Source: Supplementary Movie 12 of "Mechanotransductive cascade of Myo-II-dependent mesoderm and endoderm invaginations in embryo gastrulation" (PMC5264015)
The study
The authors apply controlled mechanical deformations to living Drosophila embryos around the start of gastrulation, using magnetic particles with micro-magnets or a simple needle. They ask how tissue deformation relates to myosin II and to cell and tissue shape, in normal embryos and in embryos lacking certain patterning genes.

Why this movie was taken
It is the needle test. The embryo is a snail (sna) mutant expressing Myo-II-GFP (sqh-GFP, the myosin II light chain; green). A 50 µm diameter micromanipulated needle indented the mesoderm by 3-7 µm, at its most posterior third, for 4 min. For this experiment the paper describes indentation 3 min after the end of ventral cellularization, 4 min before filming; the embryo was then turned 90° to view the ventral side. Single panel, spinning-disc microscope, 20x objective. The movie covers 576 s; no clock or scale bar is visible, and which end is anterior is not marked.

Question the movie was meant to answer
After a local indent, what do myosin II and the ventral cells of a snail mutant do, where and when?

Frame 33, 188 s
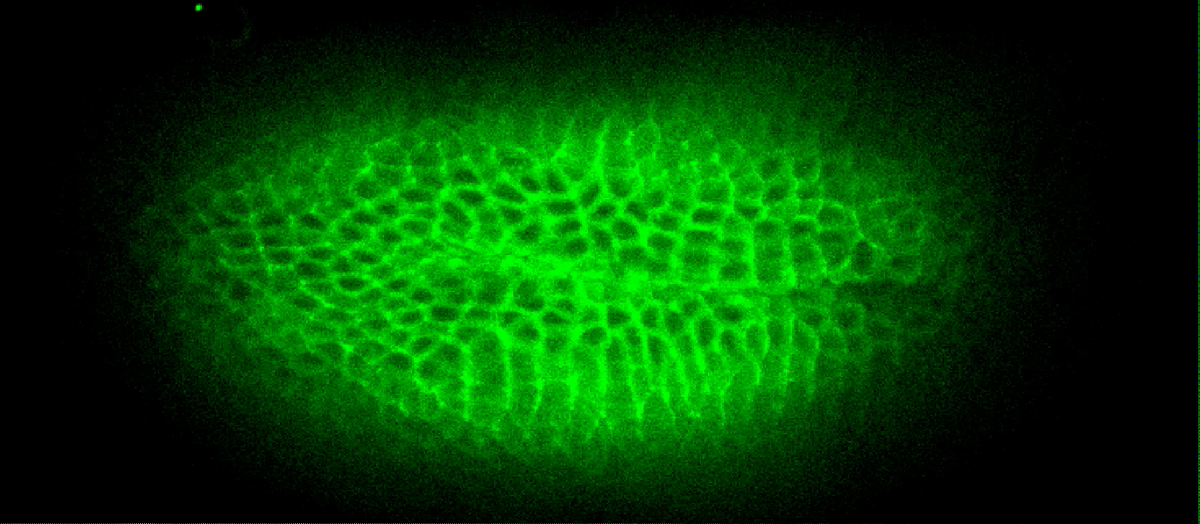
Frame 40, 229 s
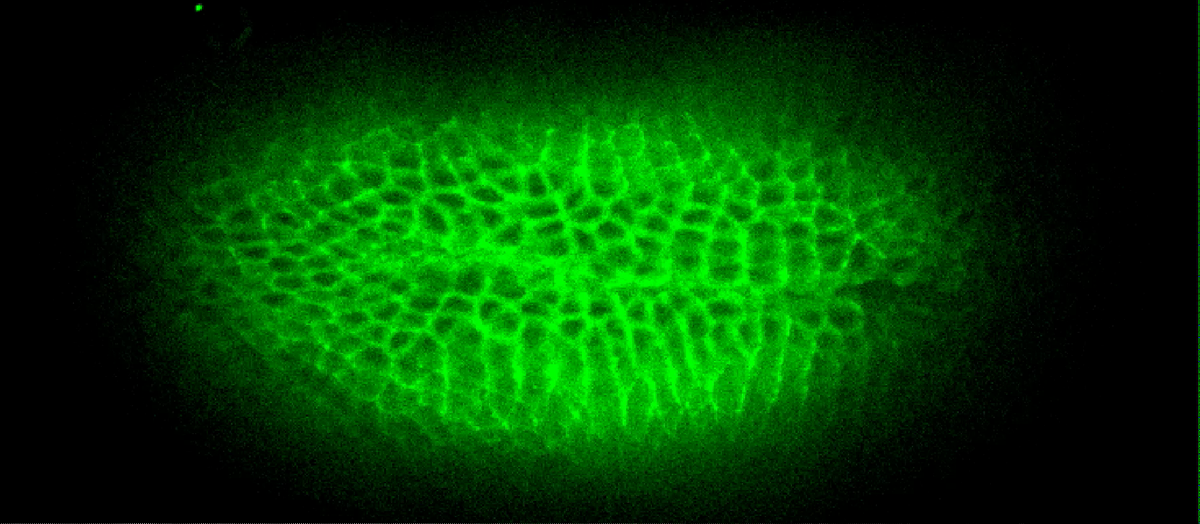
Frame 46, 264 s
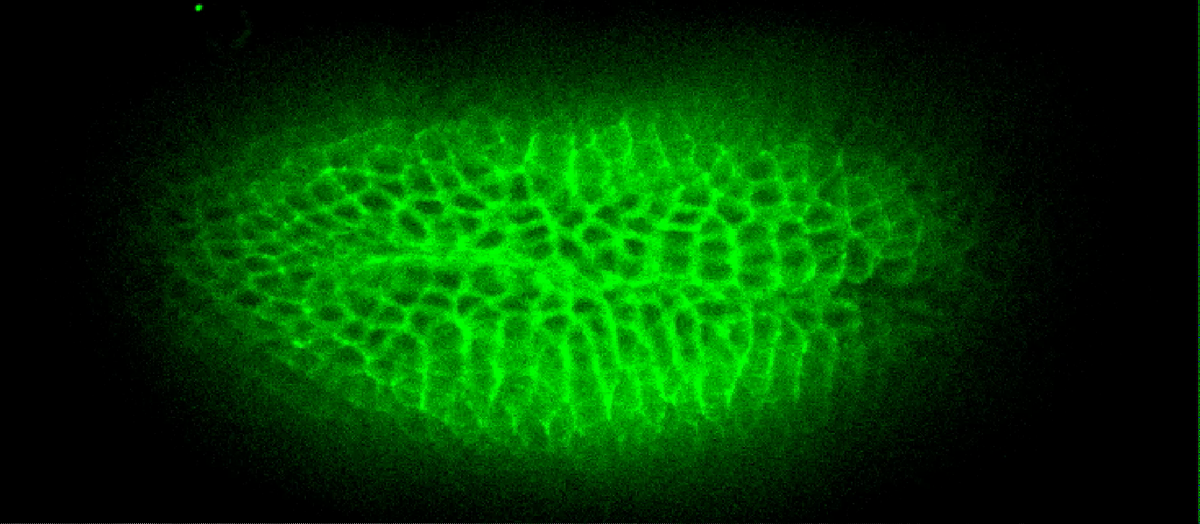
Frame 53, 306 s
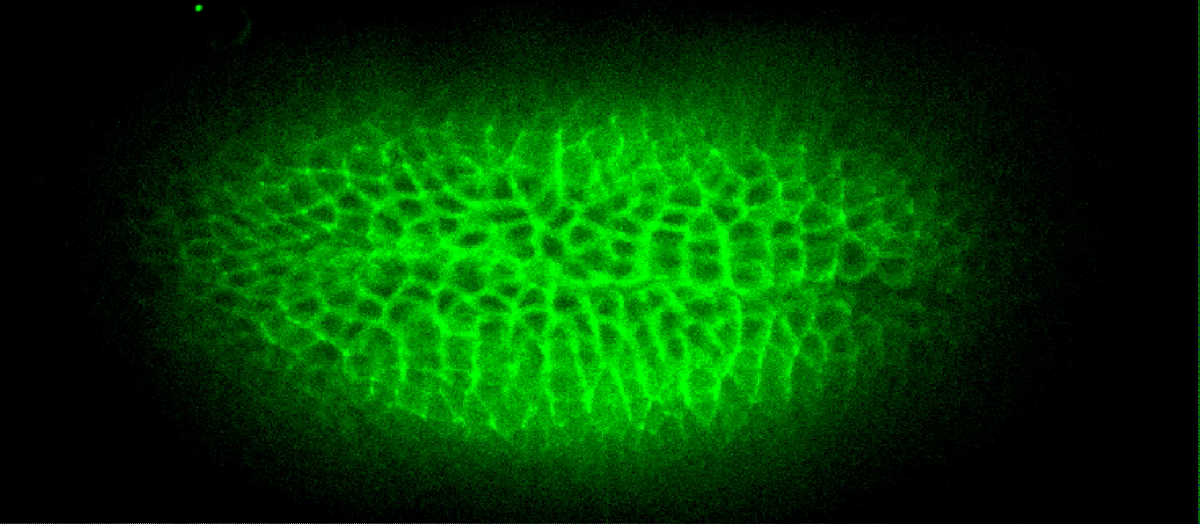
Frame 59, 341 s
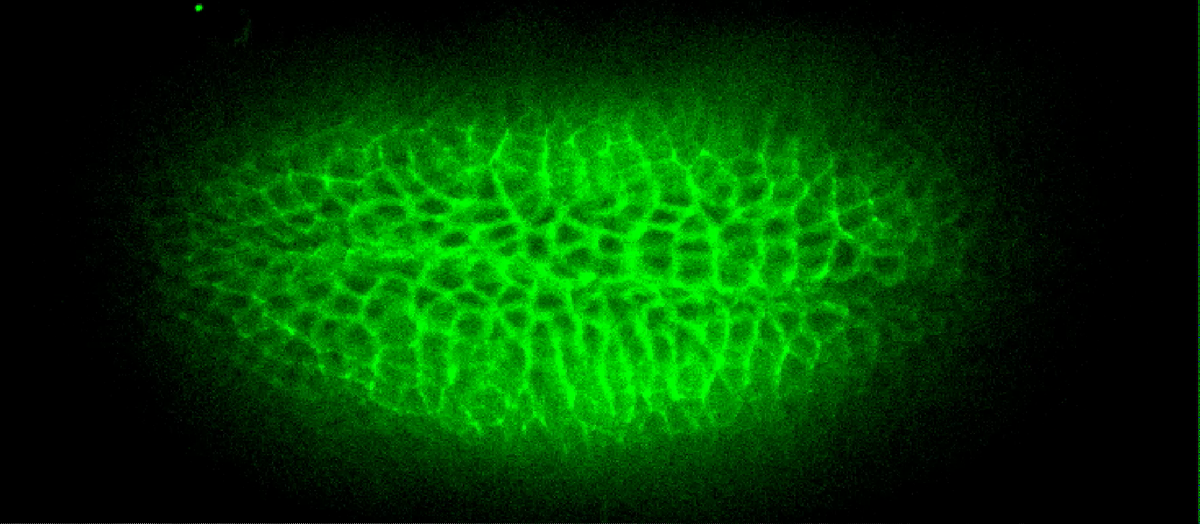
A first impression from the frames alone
The crease closes, stalls and partly reopens: a reversible fold that never locks. Seen: the two flanks converge until about 188-264 s and stall. From about 340 s they separate along the groove, and small open, dark-centred apices appear between seam and flank by 541-576 s. Earlier tracking gave about 35% widening from the closest approach, while the tissue kept lengthening. Inference: visible surface is being returned by apices re-expanding or by cells rising out of the crease. The axial stretch goes the other way, since stretching alone should narrow the strip. Known: Twist/Fog signalling normally stabilises medial myosin, and snail mutants are described as keeping it. A strain-started contraction that still relaxes would suggest that triggering and holding the fold are separable steps, or that too few cells were recruited to pass a mechanical threshold.

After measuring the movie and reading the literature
A needle-triggered crease partly opens again
In one snail-mutant fly embryo that was poked to make its belly tissue fold, the two sides of the crease came together for about four to five minutes and then moved partly apart again along one half of the crease, while the other half stayed nearly closed.

Three tests that the mechanism needs could not be run: groove depth, following the same seam cells through closing and reopening, and a second needle embryo. What follows concerns one embryo.

The needle test asks whether a brief poke can make a snail mutant fold. The first reader saw the crease close, stall and partly reopen, and the pixels support this. Of 100 frames 47 are distinct. Following the same tissue, 5 of 5 groove-side columns close to 67-70 px by 217-340 s and end at 97-111 px, a rise of 42-64%; 3 of 3 comparison columns rise 2-10%. A second tracker whose windows avoid the seam core agrees: 22-33% at the 9 of 12 groove-side positions that pass a return test, 0-10% at 7 of 7 comparison positions. Reopening starts earliest at the far right.

Axial stretch alone cannot produce this, because the tissue lengthens by 18% at the same time. Dark apices at the seam look larger late and the dark slit at the right end brightens. The simplest reading is that narrowed or sunken cells give surface back. Some measurements do not help it: seam myosin relative to the flanks barely changes, the bright band narrows, and part of the lower flank narrows too. Division, inflow of cells and tilt of the view are not excluded.

Elsewhere the result is not repeated. The one trackable stimulated snail movie closes without reopening (0 of 1), and unstimulated ones barely close, although one drifts wider by 2-11%. A Rok patch fades in another movie, which is suggestive only.

The paper reports rescue, and 10 total against 9 partial invaginations, but I found no mention of reopening. Fig. 4b and Supplementary Fig. 3d both stop at 828 s, probably before most of the reopening, though the panels were not registered to the movie.

Furrows that back out are known. Bearded mutant furrows regress, and ectodermal Rho activity is enough to unfold a furrow (PMC5693868). Early loss of contractility relaxes the mesoderm while later loss does not (PMC8896829). What is left as new is a partial, one-sided reopening after a strain trigger in a snail mutant. That starting and holding a fold are separate steps is a possible reading, not a tested one, and 'never locks' goes beyond a 576 s film.

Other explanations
1. Mitotic entry or division re-expands cells or helps them come out (about 15%). For: rounded large cells late; one seam-side cell seems to become two between 517 and 564 s. In Bearded mutants, invaginated cells appear pulled out prior to mitosis. Against: no nuclear marker, and widening starts at 220-340 s, before these signs.
2. Rising pull from the ectoderm rather than failing seam contraction; this is a cause of the same reversal, so it is not given a separate share. For: ectodermal contractility alone can unfold a furrow (PMC5693868). Untested: tension and medial myosin are not measured here.
3. Focus or view-angle change on tilted cells (about 10%). For: bright-band half-height width shrinks from 342 to 320 px, and lower-flank narrowing could be foreshortening. Against: sharpness is kept and only one half separates.
4. Inflow of other cells into the seam during axis extension (about 10%). For: strong leftward sliding, up to 37 px/min, with the two flanks shearing by up to 32 px. Against: some small seam apices were already there at 264-306 s, but individual cells were not followed, so not excluded.
5. Rolling or tracking artefact (about 5%). Against: both flanks move outward in raw kymographs, and two trackers agree.

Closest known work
PMC5693868 (opened), nearest in outcome: in Bearded mutants the ventral furrow forms, fails to close fully and regresses, with cells pulled out prior to mitosis; raising Rho activity in the ectoderm also unfolds it. Snail represses Bearded genes in the mesoderm. Same: a furrow undoing itself without removing contractility experimentally. Different: ectodermal genotype with normal snail, no strain trigger.
PMC8896829 (opened), nearest in concept: Rho1 inhibition early in mesoderm folding gives relaxation and reverse movement of ventral cells, later inhibition does not. Same: a fold short of a threshold backs out. Different: contractility removed on purpose, in embryos with mesoderm identity.
PMC7403717 (abstract only): relaxation versus ratcheting of constrictions; same idea of holding as a separate step.
PMC5264015 (source, opened): the trigger is reported, reopening is not.
Left as new: partial, one-sided reopening after a strain trigger in a snail mutant, in one embryo. Mitosis-driven reversal from other work is a memory lead; the search did not return it.

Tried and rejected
Fixed-position kymographs mix sliding with reopening, so co-moving columns were used. The first flow run gave no output and was redone on a crop. Loss of seam myosin as the cause: change too small. Reopening in Movie 11: rejected, steady closing. Global focus drift: disfavoured because one half stays nearly closed. The claim that nearly all new width is in the seam strip was dropped, since the lower flank also narrows. Which end is anterior stays unsettled: leftward sliding fits poorly with the figure's left-anterior layout, so the reopening half is not equated with the indented site.

